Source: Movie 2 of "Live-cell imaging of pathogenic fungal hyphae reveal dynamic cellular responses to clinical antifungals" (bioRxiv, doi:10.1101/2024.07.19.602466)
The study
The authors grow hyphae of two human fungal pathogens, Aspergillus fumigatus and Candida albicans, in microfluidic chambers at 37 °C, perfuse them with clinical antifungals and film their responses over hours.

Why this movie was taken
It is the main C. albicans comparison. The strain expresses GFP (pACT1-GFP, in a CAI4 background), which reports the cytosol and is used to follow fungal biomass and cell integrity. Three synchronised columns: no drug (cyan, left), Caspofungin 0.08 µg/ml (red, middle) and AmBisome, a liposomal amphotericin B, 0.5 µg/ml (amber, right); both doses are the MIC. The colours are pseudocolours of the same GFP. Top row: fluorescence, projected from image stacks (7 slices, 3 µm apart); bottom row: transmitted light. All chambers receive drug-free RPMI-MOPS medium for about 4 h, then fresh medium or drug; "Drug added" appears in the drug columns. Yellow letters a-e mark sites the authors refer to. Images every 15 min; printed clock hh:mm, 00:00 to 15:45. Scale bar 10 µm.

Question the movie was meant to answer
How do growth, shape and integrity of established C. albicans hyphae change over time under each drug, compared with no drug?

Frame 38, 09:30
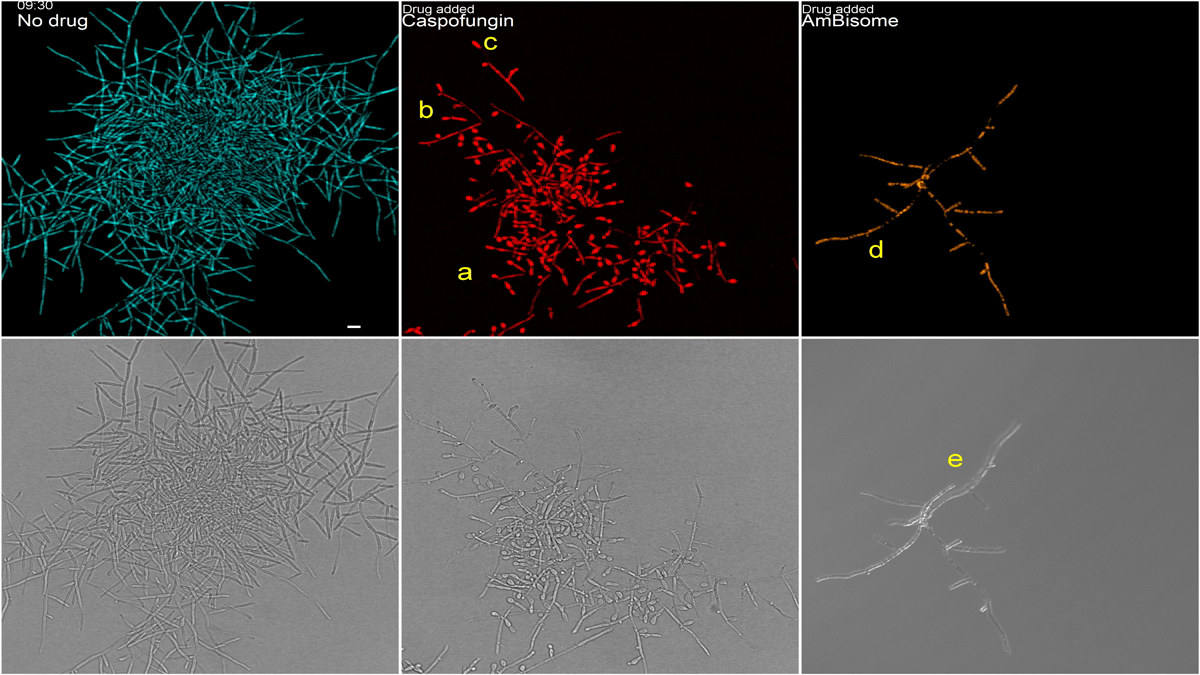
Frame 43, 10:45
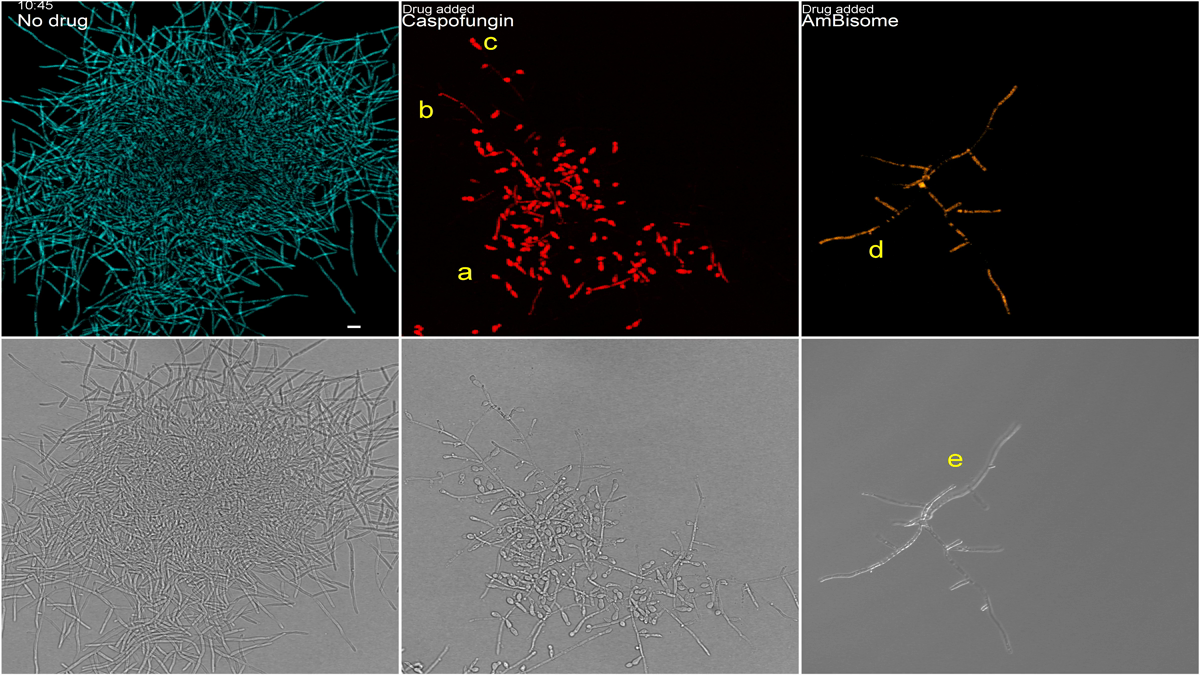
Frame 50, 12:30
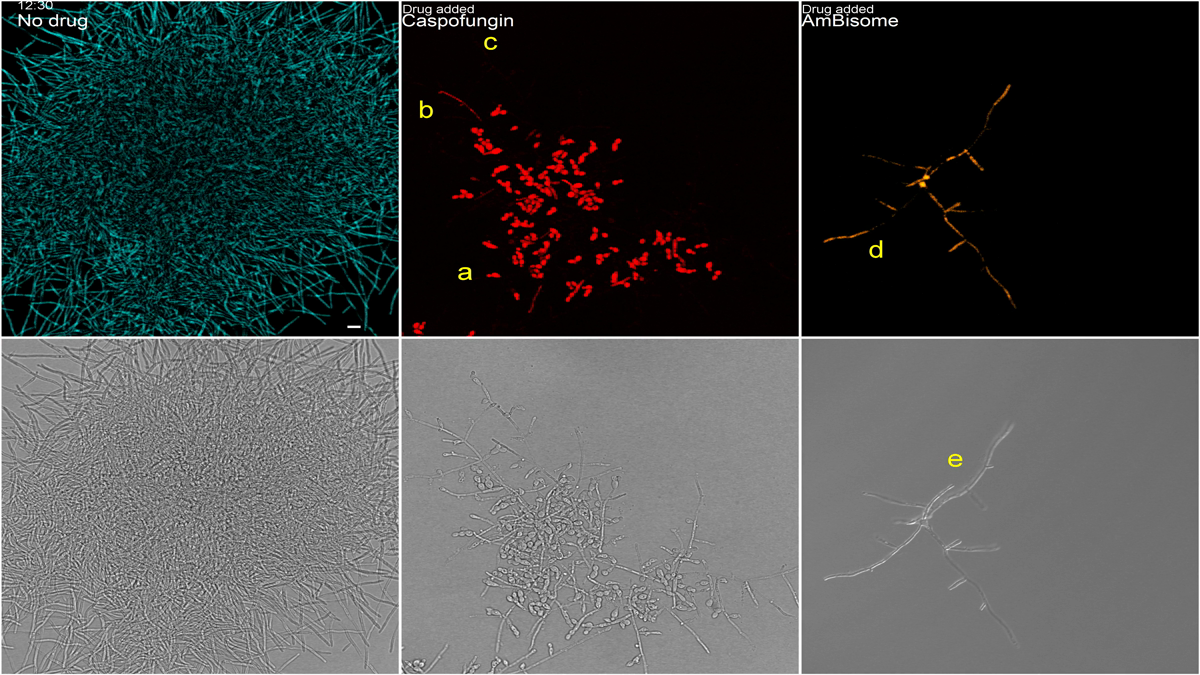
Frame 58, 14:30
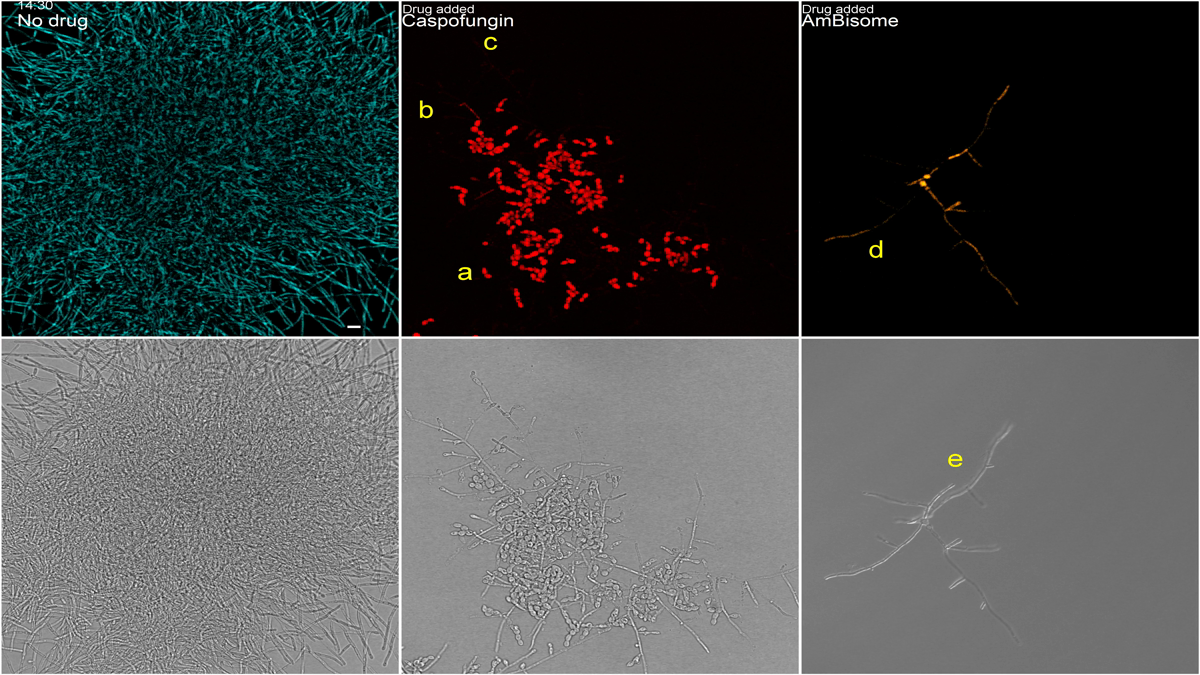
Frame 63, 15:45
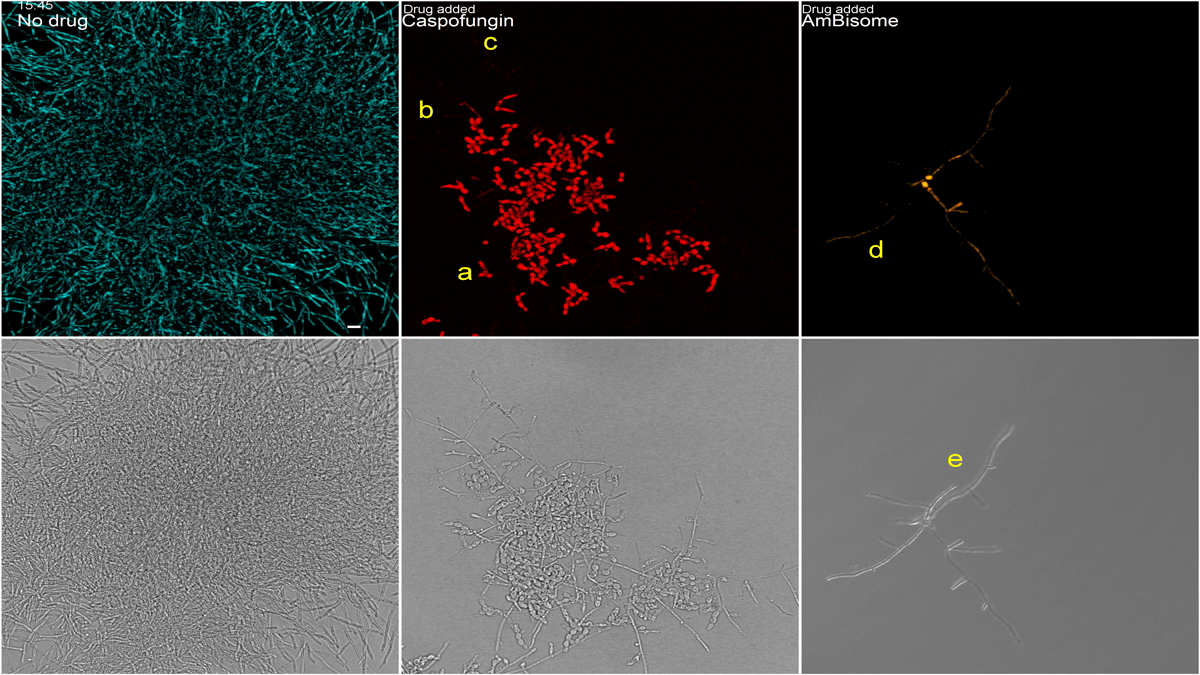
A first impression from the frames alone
Swollen budding survivors regain narrow polarised outgrowth hours after budding began. Frames show cells that budded as round lobes from about 10:45 onward sending out slender arms (notes: about 8 µm/h, roughly half the bulb width) only in the last interval. My notes place this colony in drug-free medium from 11:00 (authors' Movie S5), although the label still reads 'Drug added'. Isotropic growth and budding therefore recover well before apical growth. Inference: tip growth may need restored glucan synthesis or a renewed polarity axis, while chitin-supported budding does not. The narrow arms seem clearest on the upper and left flank; the right-hand group stays compact, so position, density or cell origin may matter.

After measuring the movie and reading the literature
A few drug-rounded Candida cells elongate after washout
In one colony filmed after caspofungin was washed away, four narrow arms grew from two clusters of rounded surviving Candida cells and cells on the left side became longer, although the authors say filament growth did not come back.

The missing test comes first: no density-matched colony kept in drug, and no second washout colony, is available. What follows is one colony, and cause is inferred.

Caspofungin turned this Candida albicans colony into scattered round budding cells. The first reader saw narrow arms late in the movie and recalled that drug had been washed out. Both hold. Movie S5 is the same colony, labelled 'Fresh RPMI added' from 11:00, while Movie 2 still reads 'Drug added'.

Four arms were tracked, from two clusters. All four lengthen steadily, at about 4-8 µm/h depending on which scale bar is trusted. The left tip is still at 13:15-13:30 and then advances; the lower b arm is absent at 14:15 and grows from 14:30. Brightfield outlines appear with the fluorescence, so they are not old hyphae refilling. They are slightly wider than pre-drug hyphae and about a quarter as fast. Clear narrow arms are rare: 3 of 46 isolated objects at the end, plus one doubtful.

Milder elongation is commoner, but only on the left. Elongated cells rise there from 8/108 at 14:00 to 29/146 at 15:45, and at two other thresholds too. On the right they do not rise (0/27 to 1/28), so the reader's regional difference stands. The early fraction was also high, partly from hyphal remnants.

Fluorescent area, flat for two hours, rises after about 13:30. This is weak evidence for washout, because area in Movie S4, with drug kept on, also rises late. S4 does lack arms in the edge areas inspected at the same drug age, and such arms would survive its resolution. Its shape count cannot serve as a control.

The reader's mechanism, tips needing glucan while buds rely on chitin, is untested. Budding did not recover first; it never stopped in drug. Constricted chains make pseudohyphal growth as plausible as germ tubes.

The paper says washout 'resulted in no recovery to filamentous growth', repeated in print. That is fair for long hyphae, but it overlooks these late arms. Figures 2 and 3 do not show them.

The nearest known result is yeast that made buds or filaments after caspofungin was removed (PMC8729787); raised chitin subsides in 4-5 h (PMC2271054). What is left as new is the cell source, survivors of lysed hyphae, with the lag and rates. Longer imaging beside a matched no-washout chamber would settle it.

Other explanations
1. Adaptation that would have occurred in drug anyway. For: S4 area rises late in drug; some drug colonies in Figure 3 regain area. Against: no arms in S4 at matched drug age. About 25%.
2. Elongated budding or pseudohyphae, not hyphae. For: constricted chains, arms 1.1-1.5 times hyphal width, a quarter of the speed. Against: lower b arm nearly parallel-sided. Undecided; compatible with the best explanation.
3. Refilling of old hyphae by GFP. Against: new brightfield outlines. The lower b arm runs beside an old hypha and is the weakest of the four. Below 5%.
4. Rotation, focus or display artefact. Cells do detach and rotate, but tips advance over 5-7 frames and component areas grow. Below 5% for the arms; the population count is more exposed to segmentation error.

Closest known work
Nearest: PMC8729787 (passages opened). C. albicans yeast in a CellASIC chamber: daughter cells 'were able to replicate and filament when the stressor was removed', and high-chitin cells could make 'buds or filaments of normal chitin content' after CaCl2+CFW or caspofungin was removed. Same: buds or filaments after removal. Different: yeast in YPD, 2 µg/ml. Left as new: survivors derived from lysed hyphae, in RPMI at the MIC, with a lag and tip rates, in one colony.
PMC2271054 (passages opened): raised chitin returns to control 4-5 h after transfer to drug-free medium; no hyphal regrowth in the passages read.
PMC12884456 (passages opened): published version of the source; states no filamentous recovery.

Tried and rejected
- My earlier claim that elongation is colony-wide, from a check by eye: rejected by the regional count (right 0/27 to 1/28).
- S4 aspect-ratio count as a control: rejected; the same count misses the S5 rise after degrading. Only visual absence of arms remains.
- Component aspect ratio and skeleton width in S5: uninformative, clusters merge, and its µm scale was wrong (34 px bar contaminated by the frame edge).
- Area regrowth as proof of washout: rejected, since S4 area also rises late in drug.
- Budding recovering before tip growth: rejected, since budding continued in drug.

